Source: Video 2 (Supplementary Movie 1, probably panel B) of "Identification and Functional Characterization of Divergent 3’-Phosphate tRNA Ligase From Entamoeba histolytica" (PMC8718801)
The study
The authors examine two RtcB proteins (EhRtcB1 and EhRtcB2), relatives of the human RNA ligase HSPC117, in the protozoan parasite E. histolytica, asking what each does and where it is in the cell.

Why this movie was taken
It is part of the description of where the tagged proteins are in living cells. A live, unfixed trophozoite (HM-1 strain) expresses EhRtcB1 with GFP fused to its amino terminus (green) and is stained with Hoechst for nuclear DNA (probably shown blue to cyan; overlap with green may also look cyan). Single merged panel, fluorescence over differential interference contrast (grey), LSM 780 confocal, time-lapse of 20 frames. The frame interval is not stated. Scale bar 10 µm.

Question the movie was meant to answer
Where in the living, unfixed trophozoite is the GFP-tagged protein found?

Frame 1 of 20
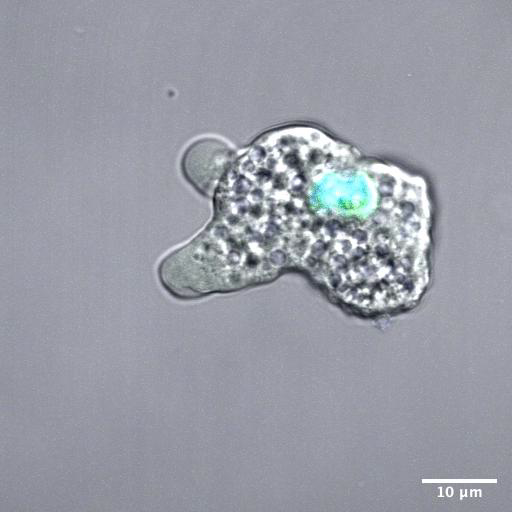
This trophozoite, the motile, feeding stage of *E. histolytica*, carries GFP-EhRtcB1 mainly at its single nucleus, where the GFP and Hoechst signals overlap heavily. GFP stands out from the DNA stain along one side of the nucleus, so the protein may not follow the DNA exactly, although some of that fringe could be nuclear movement between channel scans. A faint GFP tint in the clear protrusions may be a small cytosolic pool, or just autofluorescence.

In other organisms, RtcB ligases join RNA ends, notably the exon halves of tRNAs after intron removal, so where EhRtcB1 sits hints at which RNAs it can reach. The movie tests whether its nuclear enrichment holds in a living cell, free of fixation artefacts, as the cell moves.

The cell appears alive and active. It has pushed out two protrusions, a rounded bleb and a broader lobe, whose clear tips exclude the vesicles and vacuoles packing the endoplasm. In *Entamoeba*, actomyosin contraction raises internal pressure, and cytoplasm pushes the membrane outward where it detaches from the cortex; the rounded bleb fits that mechanism. One frame cannot show which protrusion is growing or where the cell will go.

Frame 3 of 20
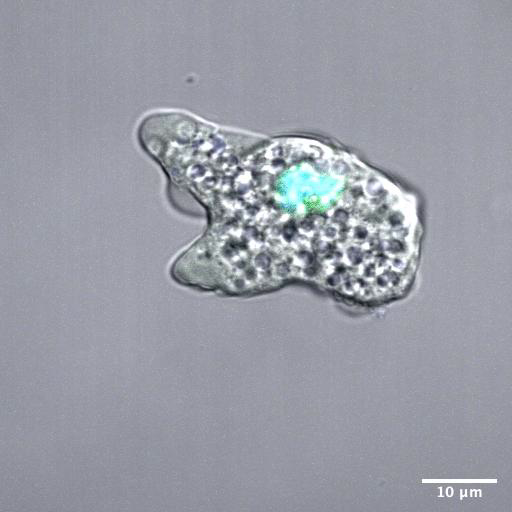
The trophozoite is turning its rounded bleb into a leading pseudopod. The bleb first lengthens, and vesicle-rich endoplasm streams in behind its clear cap; by now the pseudopod has a broader base and two new clear bulges beside it. The older lobe shortens, so it is probably losing out as pressure-driven flow is diverted to the new front. The old body edge still shows as a line beneath the upper bulge, as expected if membrane lifted off a cortex left behind, though overlapping folds could look the same.

The nucleus moves about 5 µm toward this side, while the rear edge advances much less, so the flowing endoplasm is probably carrying it. GFP-EhRtcB1 travels with it and stays concentrated there, with no comparable signal among the vesicles. A Hoechst-poor patch that still holds GFP persists on the nucleus's inward-facing side. It shows uneven DNA staining more than extra GFP, since GFP there is no brighter than over the rest of the nucleus. The patch also trails obliquely behind the moving nucleus, so a lag between channel scans could still contribute.

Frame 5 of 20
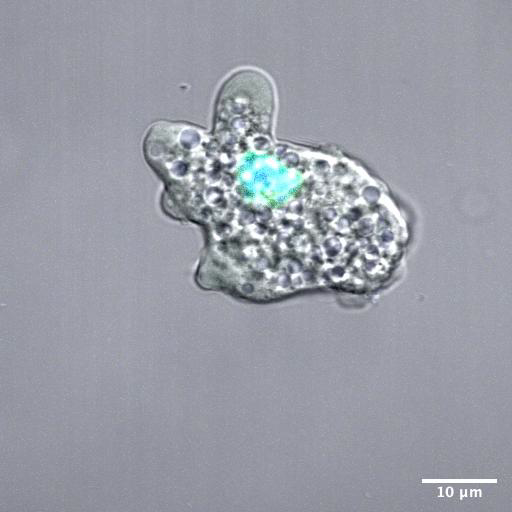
The trophozoite is changing direction: a new pseudopod grows from the clear bulge beside the first one, so that first pseudopod was only briefly the leading one. The bulge swells into a smooth dome, then extends into a blunt cylinder about 8 µm wide and nearly 10 µm long. The clear cap leads and vesicle-filled endoplasm follows, as expected if pressure lifts membrane off the cortex before cytoplasm flows in. Meanwhile the first pseudopod stalls and the older lobe withdraws by 3-4 µm; both were probably outcompeted for the same internal pressure. At the rear, a thin clear crescent begins to show beyond the vesicle-filled edge.

The nucleus shifts another 5-6 µm, to the base of the new pseudopod, probably carried by the flow, and GFP-EhRtcB1 stays concentrated there. The Hoechst-poor patch is smaller but still lies mainly on the inward-facing side, even though the nucleus has begun to turn toward the new front. Narrow GFP fringes on other edges hint at some protein at the nuclear periphery, though focus could contribute.

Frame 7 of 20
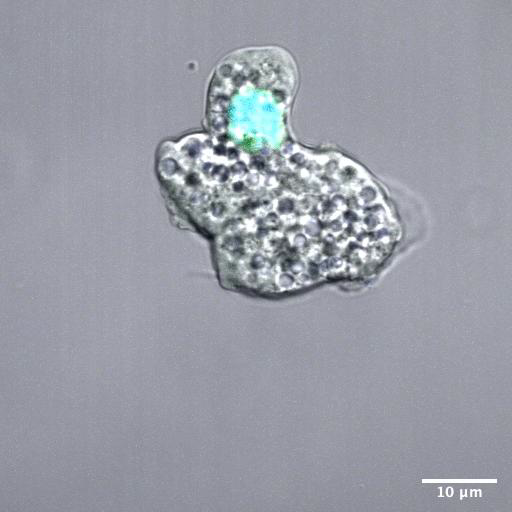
The trophozoite has committed its nucleus to the new pseudopod, while the competing fronts collapse. The nucleus moves about 8 µm from the base into the pseudopod, mostly in the first half of the interval. It lengthens along the direction of travel as it passes the neck, then rounds up, suggesting a deformable nucleus squeezed and carried by inflowing endoplasm. The pseudopod tip slows too, gaining only 2-3 µm; the pseudopod instead widens to about 12 µm and vesicles enter its clear cap. Probably a renewed cortex now resists further expansion. The first pseudopod flattens and the older lobe retracts about 3 µm, leaving a faint thread that may be a retraction fibre. At the opposite end, a thin organelle-free sheet widens to about 4 µm, partly by spreading about 1 µm outward and partly because the vesicle-filled rear draws in.

GFP-EhRtcB1 stays with the nucleus through this deformation. The Hoechst-poor patch is distinct on its trailing, inward-facing side, with GFP there about as bright as, or slightly dimmer than, over the DNA. It persists as the nucleus slows, which argues against scan lag alone, but it could lie inside the nucleus or just outside it.

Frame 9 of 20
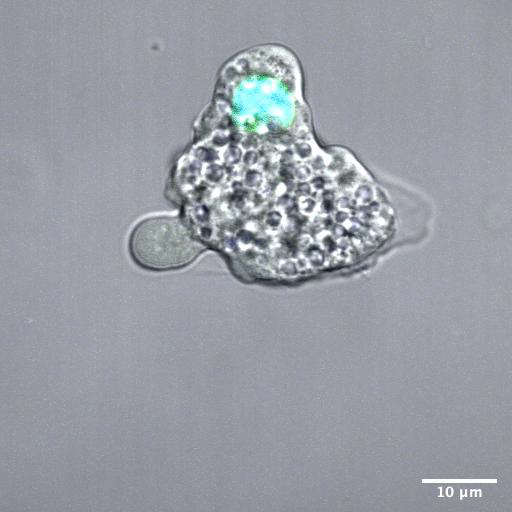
The trophozoite opens a new outlet, probably for its internal pressure: a rounded bleb bursts from the flank, in the recess between the collapsing first pseudopod and the older lobe. The bleb is already about 5 µm long midway and reaches about 9 µm, while the nucleus-bearing pseudopod's tip gains less than 1 µm. Vesicles stop at the bleb's neck, so probably the membrane has detached and the cortex left behind lets cytosol through but holds organelles back. Wrinkled membrane seen earlier on this flank may have supplied surface. The first pseudopod meanwhile sinks into the body and the main pseudopod's neck broadens.

The nucleus drifts only about 2 µm farther forward, suggesting the flow that carried it has weakened. GFP-EhRtcB1 remains concentrated there, and its trailing-side patch persists despite the slow movement, further weakening scan lag. The bleb's even, faint GFP tint favours a small cytosolic pool, far weaker than the nuclear signal. In the study's companion movies of EhRtcB2, the clear blebs of GFP-negative cells carry almost no such tint, but gain may differ, so autofluorescence is not excluded.

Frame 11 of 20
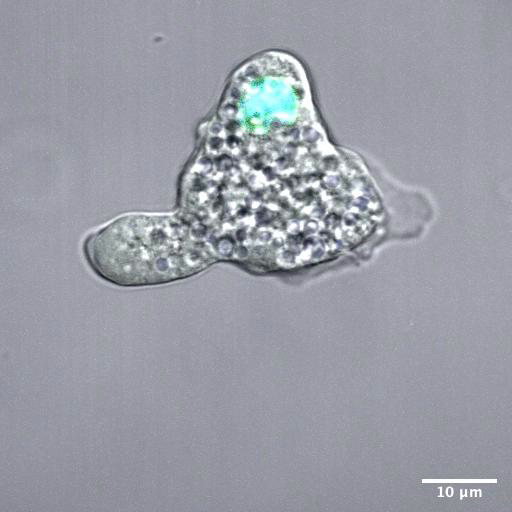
The trophozoite turns the new flank bleb into an organelle-bearing pseudopod, so the barrier at its neck was temporary. The tip advances about 4 µm in the first half of the interval, when vesicles first pass the neck, then about 2 µm as they spread farther in. Probably the cortex left behind broke down or loosened, admitting endoplasm, while new cortex slowed the tip. A crescent at the tip could be another membrane detachment, but a focus effect is possible.

The old front retreats by nearly 1 µm, and the vesicle-filled rear withdraws about 1.5 µm from a thin, nearly organelle-free sheet that stays put, perhaps held by adhesion. This suggests volume is being redirected into the flank.

The nucleus stays in the old front, shifting only about 1 µm, so the new flow has not captured it. GFP-EhRtcB1 remains concentrated there with its inward-side patch, now with little movement to produce scan lag.

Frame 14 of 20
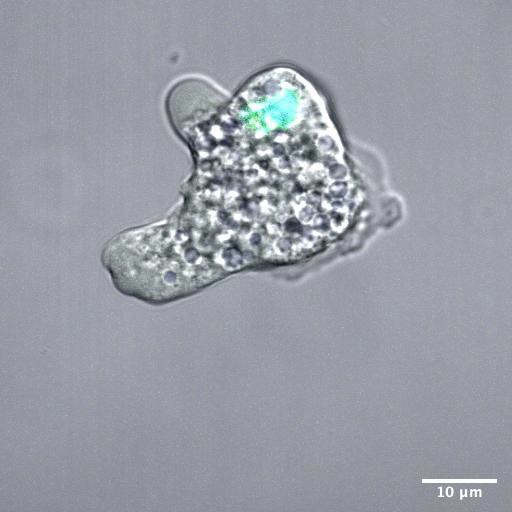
The trophozoite changes outlet yet again, probably redirecting its internal pressure, and a new bleb bursts from the flank of the nucleus-bearing pseudopod, close to the wrinkled remnant of the first pseudopod. That spot may offer spare membrane or a weak cortex. No bleb shows in the first third of the interval. It then appears as a clear dome outside the still-visible old body edge and grows to about 8 µm wide. Vesicles enter its base but stop at a sharp boundary, consistent with a cortical barrier.

The previous flank pseudopod draws back about 2 µm and its smooth tip puckers, suggesting lost pressure, and the old front withdraws nearly 2 µm. The thin rear sheet crumples and retracts about 4 µm, so its hold was temporary.

The nucleus moves only about 1 µm, but its visible profile shrinks by about a third, so it is probably tilting, being squeezed or leaving the focal plane. GFP-EhRtcB1 remains there, and its Hoechst-poor patch turns toward the side facing the new bleb as a broader, speckled area. Nuclear rotation fits this turn, but the changing profile means focus cannot be excluded; whether the patch is inside the nucleus or against it remains unresolved.

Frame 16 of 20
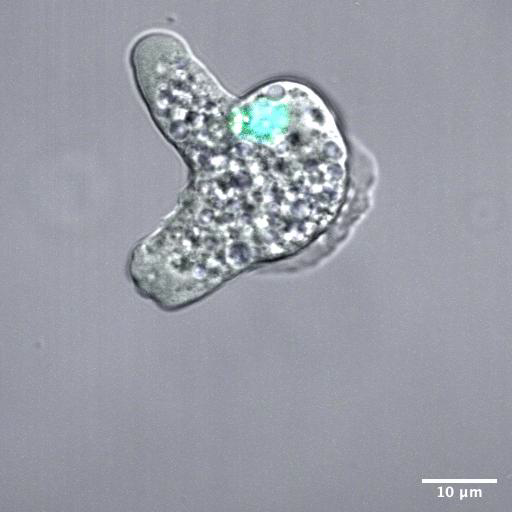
The trophozoite turns its newest bleb into the dominant pseudopod. The tip advances about 7 µm at a fairly even pace, and vesicles cross the former barrier in the first half of the interval, then fill all but a clear cap. Unlike the earlier flank bleb, this one does not slow as organelles enter, so endoplasmic inflow probably now sustains its extension.

The rest of the cell appears to supply the volume. The previous flank pseudopod retracts 3-4 µm, the old front withdraws about 2 µm and rounds up, and the vesicle-filled rear draws in with its crumpled sheet. Contraction there could drive the flow, although myosin is not labelled.

The nucleus shifts about 2 µm toward the new pseudopod's base, suggesting the flow is beginning to capture it. GFP-EhRtcB1 stays concentrated there, its Hoechst-poor patch now more compact and on the leading side. At frame 7 the patch trailed; a fixed scan lag should not reverse this way, further supporting real unevenness within or beside the nucleus.

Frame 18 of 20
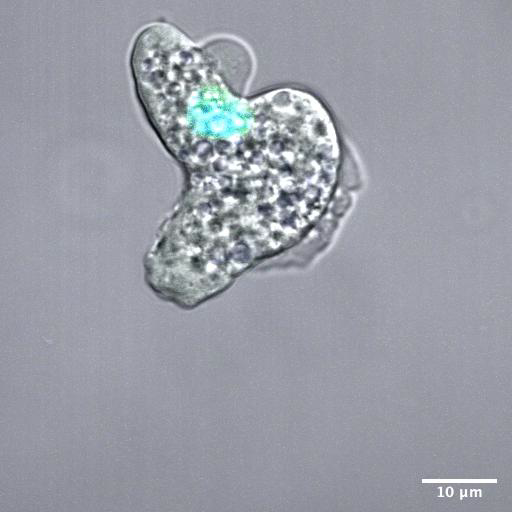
The trophozoite commits its nucleus to the newest pseudopod just as that pseudopod stalls and a new outlet opens in its side, probably relieving internal pressure. The tip gains only about 1 µm while vesicles move into the clear cap, so inflow no longer goes into extension. Membrane first lifts slightly from the flank facing the old front, then balloons into a clear dome about 7 µm wide. Vesicles stop at the old body edge, again consistent with detachment from a cortex that holds organelles back. A stiffening tip cortex probably makes this flank the easier outlet.

The nucleus moves about 6 µm into the pseudopod's base, mostly in the second half, as expected if the flow has captured it. Its visible profile also recovers from its earlier shrinkage, so it has probably flattened, tilted or returned to focus. The older flank pseudopod retracts about 2 µm and the old front about 1 µm, probably supplying volume.

GFP-EhRtcB1 stays with the nucleus. Its Hoechst-poor patch turns by roughly 90°, from the leading side to the side toward the pseudopod tip, continuing the same sense of turning as before and becoming more diffuse. Nuclear rotation explains this best, though a focus change could contribute.

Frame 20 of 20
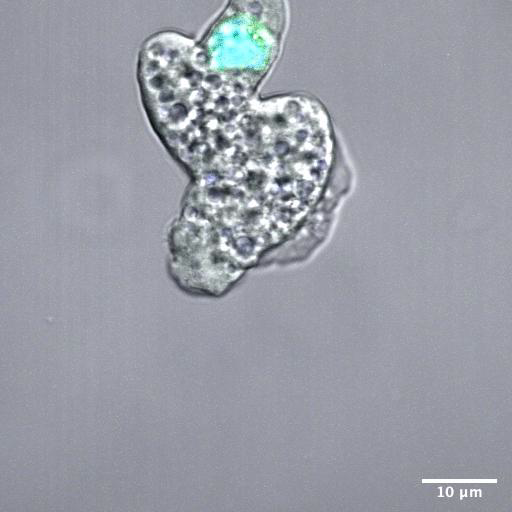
The trophozoite turns the flank bleb into its new front and sends the nucleus into it. In the first half of the interval the tip advances 5-6 µm, and vesicles and the nucleus's leading edge cross the former barrier. The tip then passes out of view, so its final length is unknown. The nucleus moves about 11 µm along its path, slightly faster in the second half, probably carried by endoplasmic inflow. The former leading pseudopod shortens by about 1 µm into a blunt lobe, while the older flank pseudopod puckers and retracts about 3 µm, probably feeding that flow.

GFP-EhRtcB1 remains concentrated at the nucleus. Midway, its Hoechst-poor patch stands out as a cap on the leading side, then flattens into a speckled rim. Since the start the patch has turned about three-quarters of the way round the nucleus, mostly late and always in the same net sense. A fixed peripheral compartment on a rotating nucleus would do this, but the movie has no marker to place it inside the envelope.

Across these repeated changes of front, the tagged protein's main pool stays nuclear in this living cell, so fixation does not create that pattern. The faint cytosolic signal remains unproven.

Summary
This trophozoite moves by repeatedly changing its front, probably by redirecting internal pressure. Membrane probably detaches from the cortex as a clear bleb, vesicle-rich endoplasm follows, and the bleb becomes a pseudopod while older fronts shrink. Times are frame numbers, because the interval is not stated.

The bleb at frame 1 becomes the leading pseudopod by frame 3, and a neighbour replaces it by frame 5. The nucleus enters that neighbour by frame 7. A flank bleb appears by frame 9 and fills with organelles by frame 11, but the nucleus stays in the old front. Another bleb appears by frame 14 and dominates by frame 16. The nucleus reaches its base by frame 18, as a side bleb opens, and moves into that newest front by frame 20. A thin rear sheet emerges from frame 5, crumples by frame 14 and persists to the end.

The flow probably carries the nucleus, as described for organelles in this species [PMC5569094], although neither actin nor myosin is labelled here. The GFP-tagged protein travels with it throughout.

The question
The tagged protein, most likely GFP-EhRtcB1, is concentrated at the nucleus. Its signal overlaps Hoechst heavily in every frame, most usefully at frames 1, 5, 11, 16 and 20, where the nucleus occupies different parts of the cell. The vesicles show no comparable signal.

Companion movies support this. In the low-magnification movie that should show the same protein, some cells have GFP at the nucleus and GFP-negative nuclei show only Hoechst, so the overlap is not simply Hoechst spilling into the GFP channel. The EhRtcB2 movies show GFP filling the cytosol around vacuoles and largely sparing the Hoechst-stained nucleus, so GFP fusion does not by itself send a protein to the nucleus.

The movie answers the main question clearly for this one unfixed cell, but only partly at finer scale. The merged panel, clipped bright overlap and lack of a nuclear-envelope marker leave intranuclear and perinuclear pools unresolved. The faint signal in clear pseudopods is probably a small cytosolic pool, since GFP-negative blebs in the companion EhRtcB2 movies have almost none, but differing gain leaves autofluorescence possible. A tagged, possibly overexpressed fusion may also differ from native EhRtcB1, and the file lacks a strain label.

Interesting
1. A Hoechst-poor patch still holds GFP at one edge of the nucleus, trailing at frame 7, leading at frame 16 and forming a rim at frame 20. It is poor in DNA stain, not visibly richer in GFP. It turns about 270° in one net sense, mostly after frame 15, as if fixed to a rotating nucleus, although the nuclear profile shrinks around frames 13-15 and focus may contribute. In fixed *E. histolytica*, nucleolar proteins lie around the periphery or at one or two poles [PMC4712492], so a nucleolar pool is possible. I am fairly sure the unevenness is real, but unsure of its location. Separate-channel z-stacks with fibrillarin and envelope markers would test this.

2. Vesicles stop at the old body edge during blebbing (frames 9, 14 and 18), then cross it. A cortex left behind may act as a temporary sieve whose breakdown admits endoplasm, as proposed for this species [PMC5569094]. I am fairly sure of the delay, less of its cause. Live F-actin and membrane markers, with actin or myosin inhibitors, would test it.

3. The nucleus enters some pseudopods but not the flank pseudopod of frames 9-11. Distance from the flow or cytoskeletal anchoring could decide this. With one cell, this is tentative. Vesicle-flow tracking across many cells, with and without cytoskeletal inhibitors, would separate passive carriage from tethering.

